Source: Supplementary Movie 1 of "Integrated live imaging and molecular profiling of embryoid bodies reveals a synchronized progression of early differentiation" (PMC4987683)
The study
The authors film embryoid bodies (EBs), balls of aggregated embryonic stem cells, by live 3D two-photon imaging, then profile gene expression in single EBs to study early differentiation.

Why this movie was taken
It is part of the basic description of untreated EBs. One EB of E14 Brachyury-GFP mouse stem cells (EBs started from about 500 cells) differentiates without added directing signals. GFP reports Brachyury, a mesendoderm marker. Left: 3D view of the GFP channel. Centre: segmentation of the same data, each point a GFP-positive object (about 1.4 cells per point); the point shades and dashed magenta line are not explained. Right: total number of GFP points against time (green dots) over a fitted model curve, shown in full throughout; the red dot appears to mark the current time. Imaged from about 60 to 100 h after the switch to differentiation medium, frames 1-2 h apart, slices 3 µm apart. Box axes are probably in µm.

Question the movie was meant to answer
Where in the EB is Brachyury-GFP signal seen, and how do its position and amount change over time, if at all?

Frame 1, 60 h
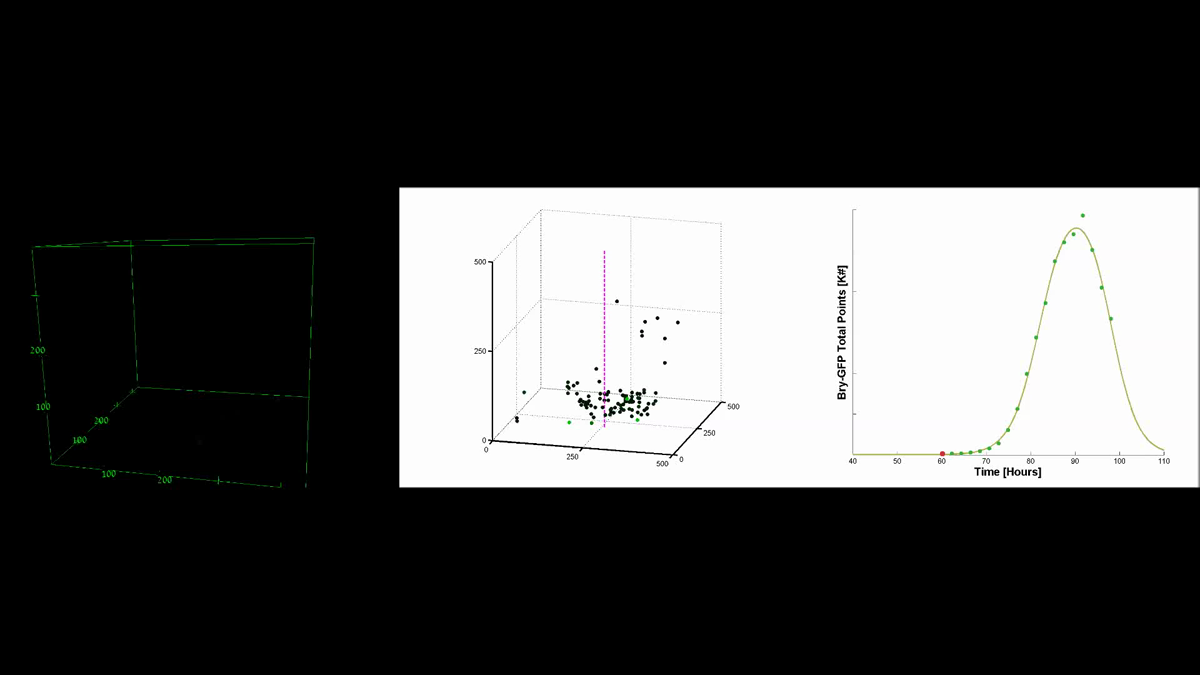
An embryoid body is a ball of embryonic stem cells, here begun from about 500, that leaves pluripotency once moved to differentiation medium. No directing signal is added, so its cells probably rely largely on cues they make themselves, although the medium may contribute: in other work, aggregates left in plain serum-free medium mostly turn neural and only about a tenth show polarised Brachyury (PMC4302915). In embryos and EBs, Wnt, Nodal and BMP signalling switches on Brachyury, the T-box transcription factor of primitive-streak-like mesendoderm. Brachyury-GFP reports that switch with some delay, because GFP must be made and mature, and it may outlast the gene's own activity. The experiment asks where in the ball cells enter this state, and whether they do so together, spread from a site, or later leave it.

At 60 h the EB is almost entirely Brachyury-negative: the 3D GFP view shows no discernible cells, and the current count sits at the baseline of a scale in thousands. Segmentation still finds roughly a hundred objects, mostly gathered low in the imaged volume, with a few scattered higher. These may be the first weakly expressing cells, but with so little visible GFP, some are probably autofluorescence or noise. The EB's outline is not shown, and deep signal may be dimmed by scattering, so this clustering does not yet establish a localised origin.

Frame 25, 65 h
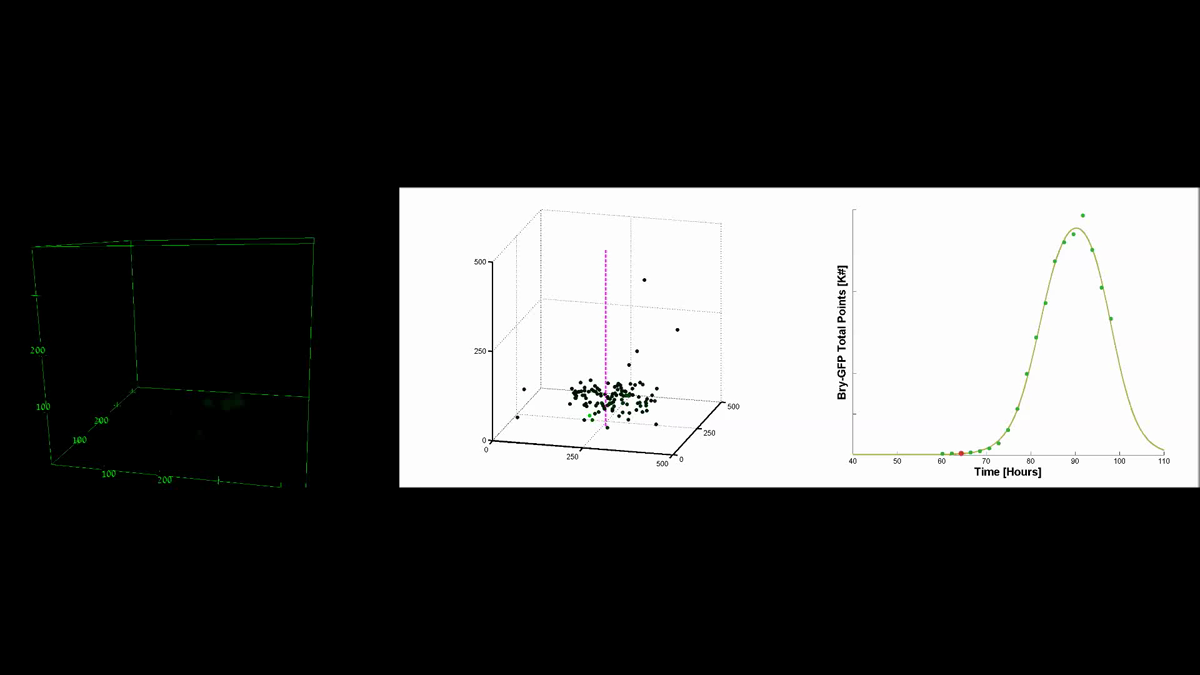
A few cells near one side of the EB are probably beginning to express Brachyury: a barely detectable GFP patch, absent at 60 h, appears by about 62 h on the plot and is broader and clearer at 64 h, low in the volume and off to one side. The patch holds its place as it brightens, which suggests cells gradually accumulating reporter rather than a passing fluctuation. The segmented objects also thicken into a more continuous low layer, but their total stays close to baseline, so most of the EB has not made the switch.

The scattered higher objects do not keep their positions from one time point to the next, which strengthens the case that they are noise rather than early expressing cells. The low layer is broader than the visible patch, so it may still include background. Neighbouring cells may share a local Wnt or Nodal signal that favours this site, but one faint patch cannot show that, and dimming of deep signal could exaggerate the asymmetry.

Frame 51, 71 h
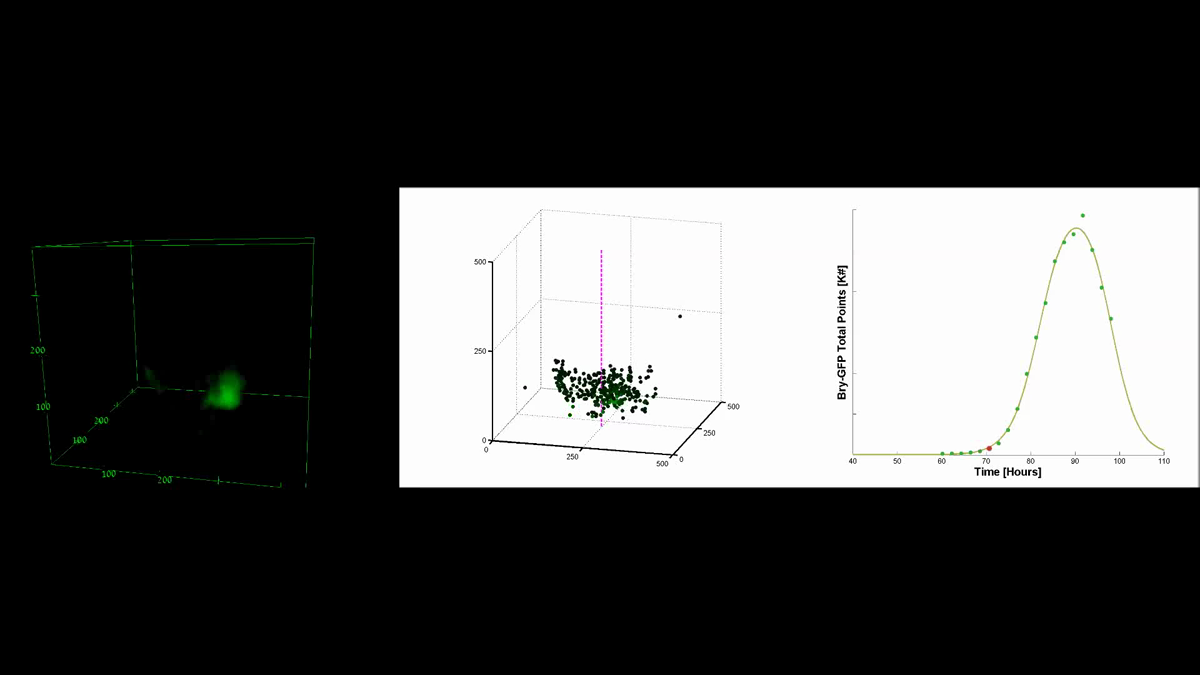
Brachyury expression is now established at one site in the EB: the patch first seen near 62 h stays in place, brightens steadily and broadens by 71 h. The plotted count rises about fivefold in 6 h, although both values lie close to baseline. That is far more than division of the first positive cells could supply, as mouse ES cell populations typically need 13 h or more to double (PMC4715829). Most of the gain must be cells newly switching on the gene or accumulating enough GFP to be detected. Neighbours may be recruited by shared Wnt and Nodal signals, which reinforce each other in the embryo, but signalling is not visible here.

A second, much fainter GFP area lies across from the first, barely detectable near 69 h and clear by 71 h, where objects had begun to gather along a rising edge by about 66 h. Onset is therefore strongly uneven but probably not confined to a single focus. The overall count has only just left baseline.

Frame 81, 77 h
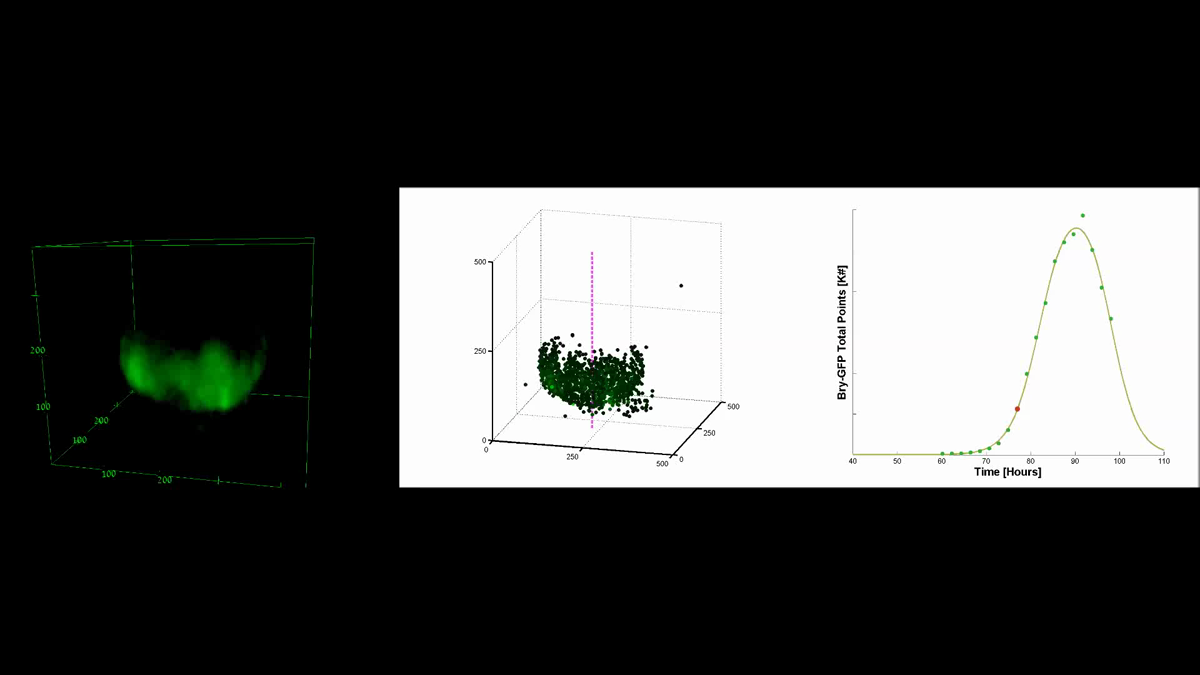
The EB has moved from local onset to widespread Brachyury activation on its imaged lower side. The second site brightens by 73 h while still separated from the first by a dim gap. That gap fills from 75 h, and by 77 h GFP forms a nearly continuous, uneven bowl. Two sites therefore intensified before they joined, which confirms that visible onset was not confined to one focus. Objects already lay between them at 71 h, so weakly expressing cells there probably brightened in place, though recruitment by neighbours through Wnt and Nodal could contribute.

The count roughly doubles every 2 h, to about a fifth of its eventual maximum, far too fast for division. Much of the low layer I suspected of being background now carries clear GFP, so it probably included early expressing cells. Its end beyond the first focus does not: those objects stay weak and now sit as a small group outside the bowl, so they are probably shed cells or background rather than part of the wave. The bowl's upturned rim suggests expression along the EB's curved outer region, but signal lost with depth could hide positive cells in the interior or upper half.

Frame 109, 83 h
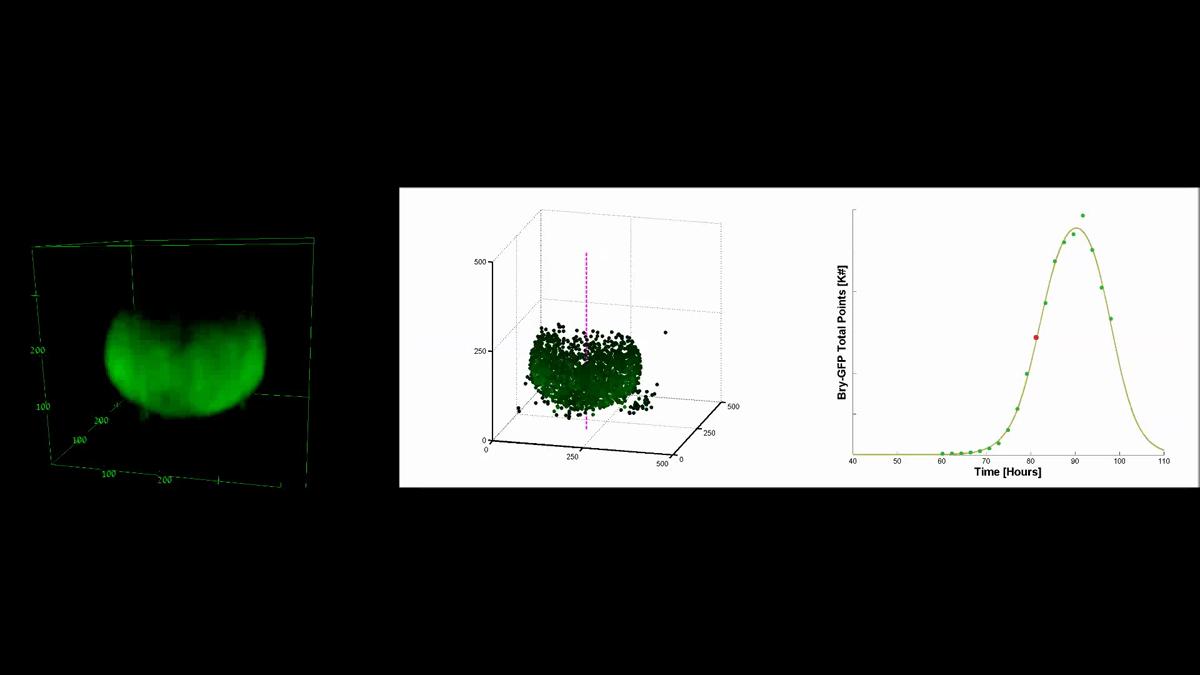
Brachyury activation is now spreading through almost the whole visible lower part of the EB. The plot's own marker puts this frame at about 81 h. Over roughly 4 h the count rises about 2.5-fold, to half its eventual maximum, so most of the gain must still be cells crossing the detection threshold rather than dividing. It now adds similar numbers every 2 h instead of doubling, perhaps because fewer negative cells remain within reach.

The two early sites lose their prominence as cells between and above them catch up: by 79 h the gap is largely filled, and by 81 h GFP is fairly even with a higher rim. Early cells may have begun only a few hours ahead, with shared Wnt and Nodal signals probably helping the rest follow. The bowl also widens slightly, through EB growth or newly detected outer cells. A dim notch persists at its upper centre, consistent with less expression inside or with signal lost at depth.

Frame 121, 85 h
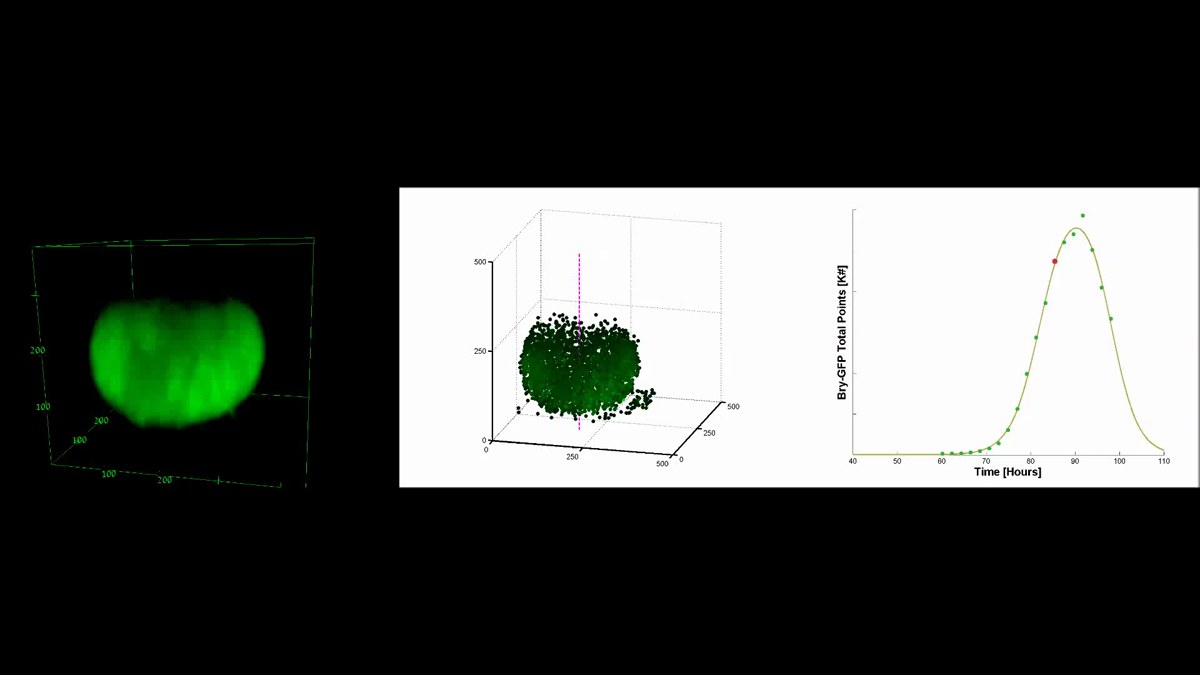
Brachyury activation has reached most of the imaged EB, and cells in the region that lagged are now catching up. From 81 h to about 85 h on the plot, the count rises roughly 1.6-fold to four-fifths of its maximum. It still adds similar numbers every 2 h, so cells keep crossing the detection threshold at a nearly steady rate, with some contribution from division now possible.

GFP climbs the sides by 83 h, then fills most of the upper-centre notch by 85 h. This argues against a lasting Brachyury-negative zone there, although brightening cells could simply have overcome signal loss at depth. The fairly flat upper limit may likewise mark imaging depth rather than a tissue boundary.

Expression becomes uneven again as it strengthens: one lower flank and the opposite side outshine the middle, probably because cells there have accumulated more reporter. The GFP-positive region also widens by nearly a tenth, consistent with EB growth or newly detectable outer cells.

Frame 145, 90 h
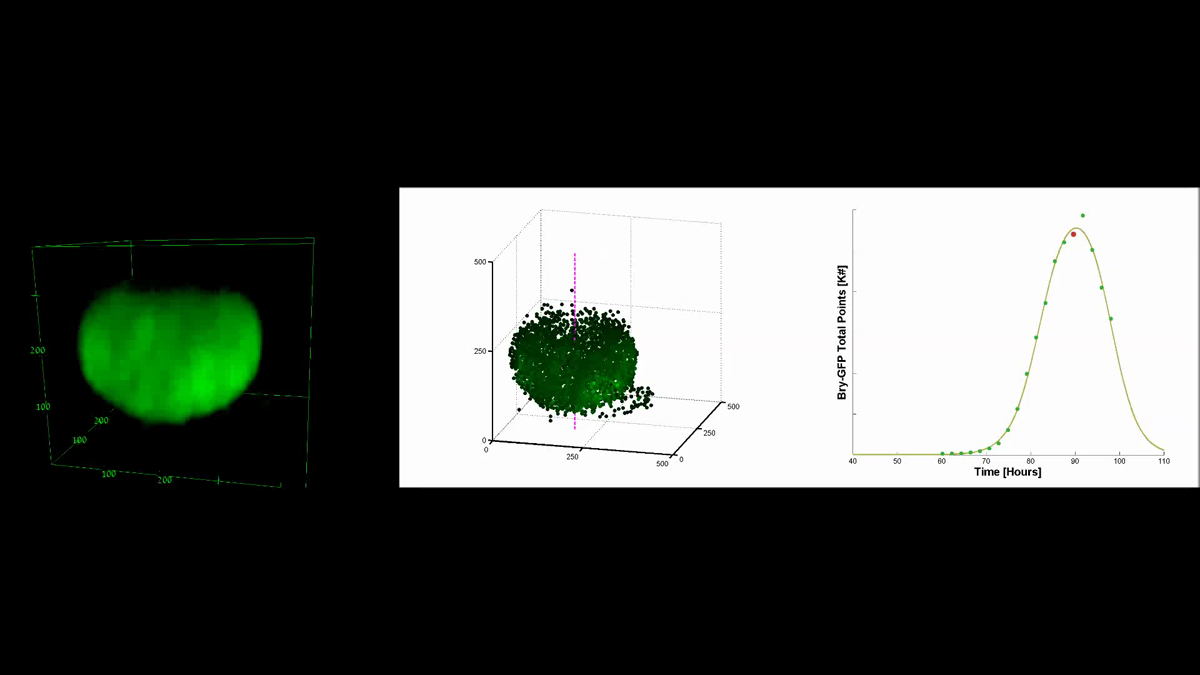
Brachyury activation is approaching its plateau: most cells within reach of imaging that will switch on have probably done so. From about 85.5 to 89.5 h on the plot, the count rises only 1.14-fold, to just over nine-tenths of its maximum, with a smaller gain in each step. Total GFP in the 3D view levels off too, rising about a tenth to 88 h and then by only about 1% to 90 h. Unlike earlier, division of positive cells could supply all of the increase in number, so little new recruitment is needed. Slowing could also mean that some cells are already losing reporter while others gain it, or that crowded cells are no longer counted separately.

The upper-centre notch is nearly filled by 90 h, further weakening the idea of a negative zone there. The GFP-positive region widens by about 5%, consistent with EB growth.

Reporter level remains uneven: one lower flank stays brightest, while the opposite side loses its prominence, dimming slightly as the middle brightens to overtake it. Cells there may be reducing Brachyury expression or rearranging, but a change in signal loss as the EB grows or shifts is also possible.

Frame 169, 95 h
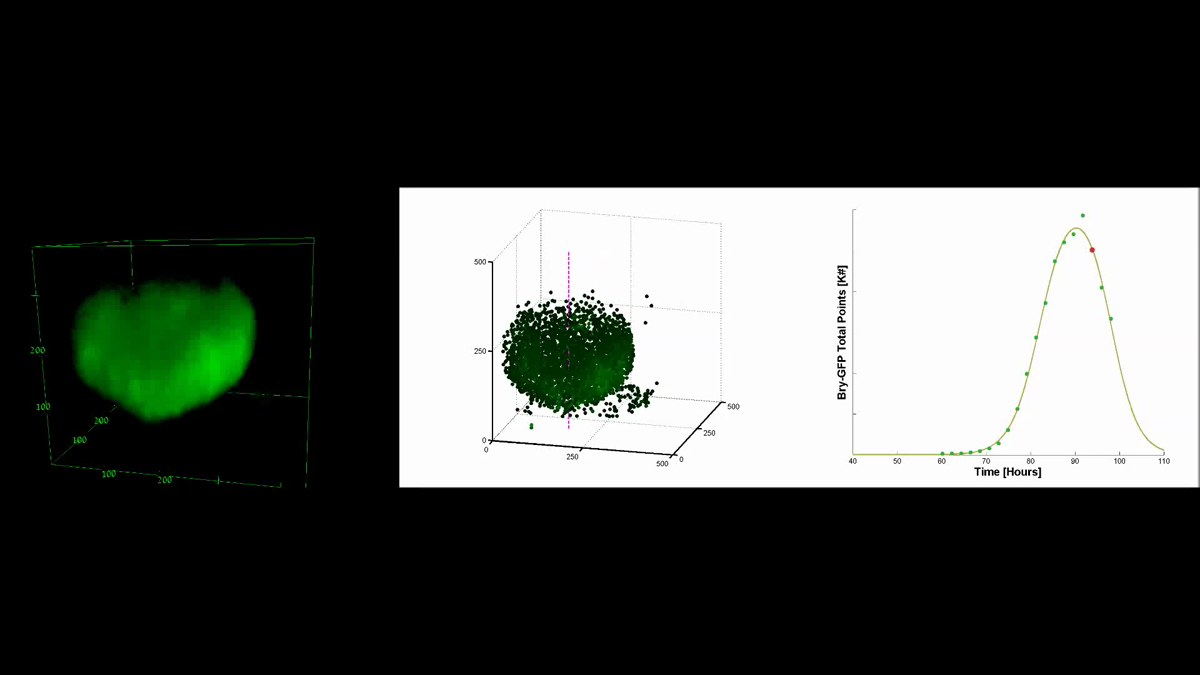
Brachyury expression in the EB passes through a short plateau and then begins to decline. The count rises about 9% to its maximum near 92 h, but total GFP in the 3D view is level within about 1% from 88 to 92 h, so dimming in some regions already offsets gains elsewhere. By 94 h on the plot the count has dropped about 15%, below its 90 h value, and total GFP has fallen by about a fifth. The highest count could include some overshoot, but the fall in GFP itself shows that the decline is more than a counting effect.

The loss is widespread but uneven: GFP falls by roughly a fifth through the middle and on the opposite side, and by about a tenth in the bright flank. Cells in that flank may still be expressing the gene, or may simply hold more reporter. In other work, Brachyury expression in EBs peaks around day 3-4 of differentiation (PMC3316570). Because GFP is usually long-lived, many weak cells probably slip below threshold together as synthesis falls and division dilutes the protein.

The GFP-positive outline also changes abruptly by 94 h, becoming more pointed below and irregular above. Reshaping, or a shift or rotation that alters signal loss, could therefore explain part of the dimming.

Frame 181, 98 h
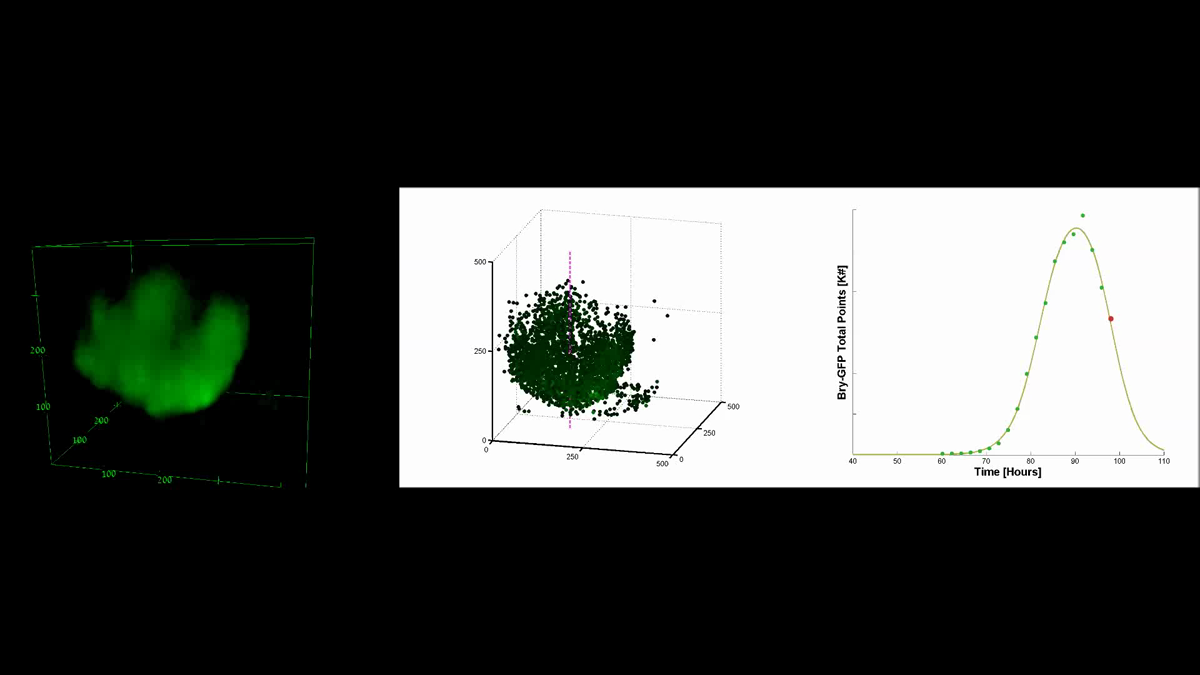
Brachyury-GFP is now being lost quickly and patchily. From about 94 to 98 h on the plot the count falls by a third, to under three-fifths of its peak, in nearly equal steps, and total GFP falls by more than a quarter, which confirms the decline. Typical GFP stability and dilution by division would not halve each cell's reporter this fast, but many cells near threshold could drop out together once transcription stops.

The upper flanks lose most, about two-thirds of their signal, while the top of the central part loses about a fifth and the base roughly a tenth. At 96 h shallow dips flank the central part. By 98 h the one between it and the bright flank has deepened into a cleft, also sparse in segmented objects, leaving separate lobes above a still-positive base. The bright flank I thought might be holding on now dims too, with its strongest signal confined near the base.

The central lobe rises above the earlier flat top, so that top was not a fixed imaging limit, and uniform depth loss cannot explain the pattern. Cells in the cleft may be leaving the Brachyury state, or tissue may be reshaping or cavitating, which GFP alone cannot distinguish.

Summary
Brachyury, a marker of mesendoderm entry, switches on in an embryoid body given no directing signal, so the trigger probably arises largely among its own cells; from other work, Wnt, Nodal and BMP are likely, but none is visible here. A companion movie supports Wnt: an EB given the Wnt activator CHIR shows GFP by 42 h, its untreated control only by about 72 h. At 60 h almost no cell shows GFP. A first focus appears near 62 h and a second across from it, barely detectable near 69 h and clear by 71 h. Both brighten before joining in a bowl around 77 h. Between 71 and 77 h the count roughly doubles every 2 h, too fast for division, so many cells must be crossing the detection threshold within hours of one another. It reaches half its maximum near 81 h and peaks near 92 h, when GFP fills most of the imaged volume; total GFP is level from about 88 to 92 h. By 98 h the count is under three-fifths of the peak, and the positive tissue is lobed and cleft. Brachyury is therefore probably a transient state, although GFP lags gene activity and cannot show what cells become next.

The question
The movie answers this partly. The amount is clear: GFP-positive objects rise from baseline (60-71 h), climb steeply (77-85 h), peak near 92 h and fall by 98 h. Position also changes: two foci low in the EB (71 h) merge into a bowl that fills upward (77-85 h), become a nearly filled mass (90 h), dim widely (94 h), then thin most in the upper flanks with a cleft (96-98 h). Unresolved are the true interior and upper half, because the EB outline is not shown and deep signal may be lost, and whether cells move or switch in place. A small group of weak objects beside the EB's lower edge never joins the wave and is probably shed cells or background. The return to baseline is only the fitted curve; imaging stops with many cells positive.

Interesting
First, Brachyury starts at two separated sites. The EB may break symmetry more than once before expression becomes general. I am fairly sure of two visible foci, less sure they are independent, since weak objects lay between them. In the companion movie of six untreated EBs, onset ranges over many hours and several also begin as more than one low spot, so onset at several sites may be common. Wnt and Nodal reporters, imaged from opposite sides in many EBs, would test this.

Second, the flank near the first focus is the brightest at 90 h, and the strongest remaining signal at 98 h lies near its base. Early cells may accumulate more reporter or keep expressing longer. Confidence is low because the EB may have rotated. Tracking sparsely labelled nuclei and using a destabilised reporter would separate these.

Third, loss opens a cleft between positive lobes. The pattern is clear, its cause is not: cells could be leaving the state together, sorting, dying or forming a cavity. At least two of the six companion EBs also dim from above, leaving an uneven low band or notched bowl, so patchy loss is not peculiar to this one. A constitutive membrane marker, a death dye and staining for later mesoderm and endoderm markers at 98 h would distinguish these.

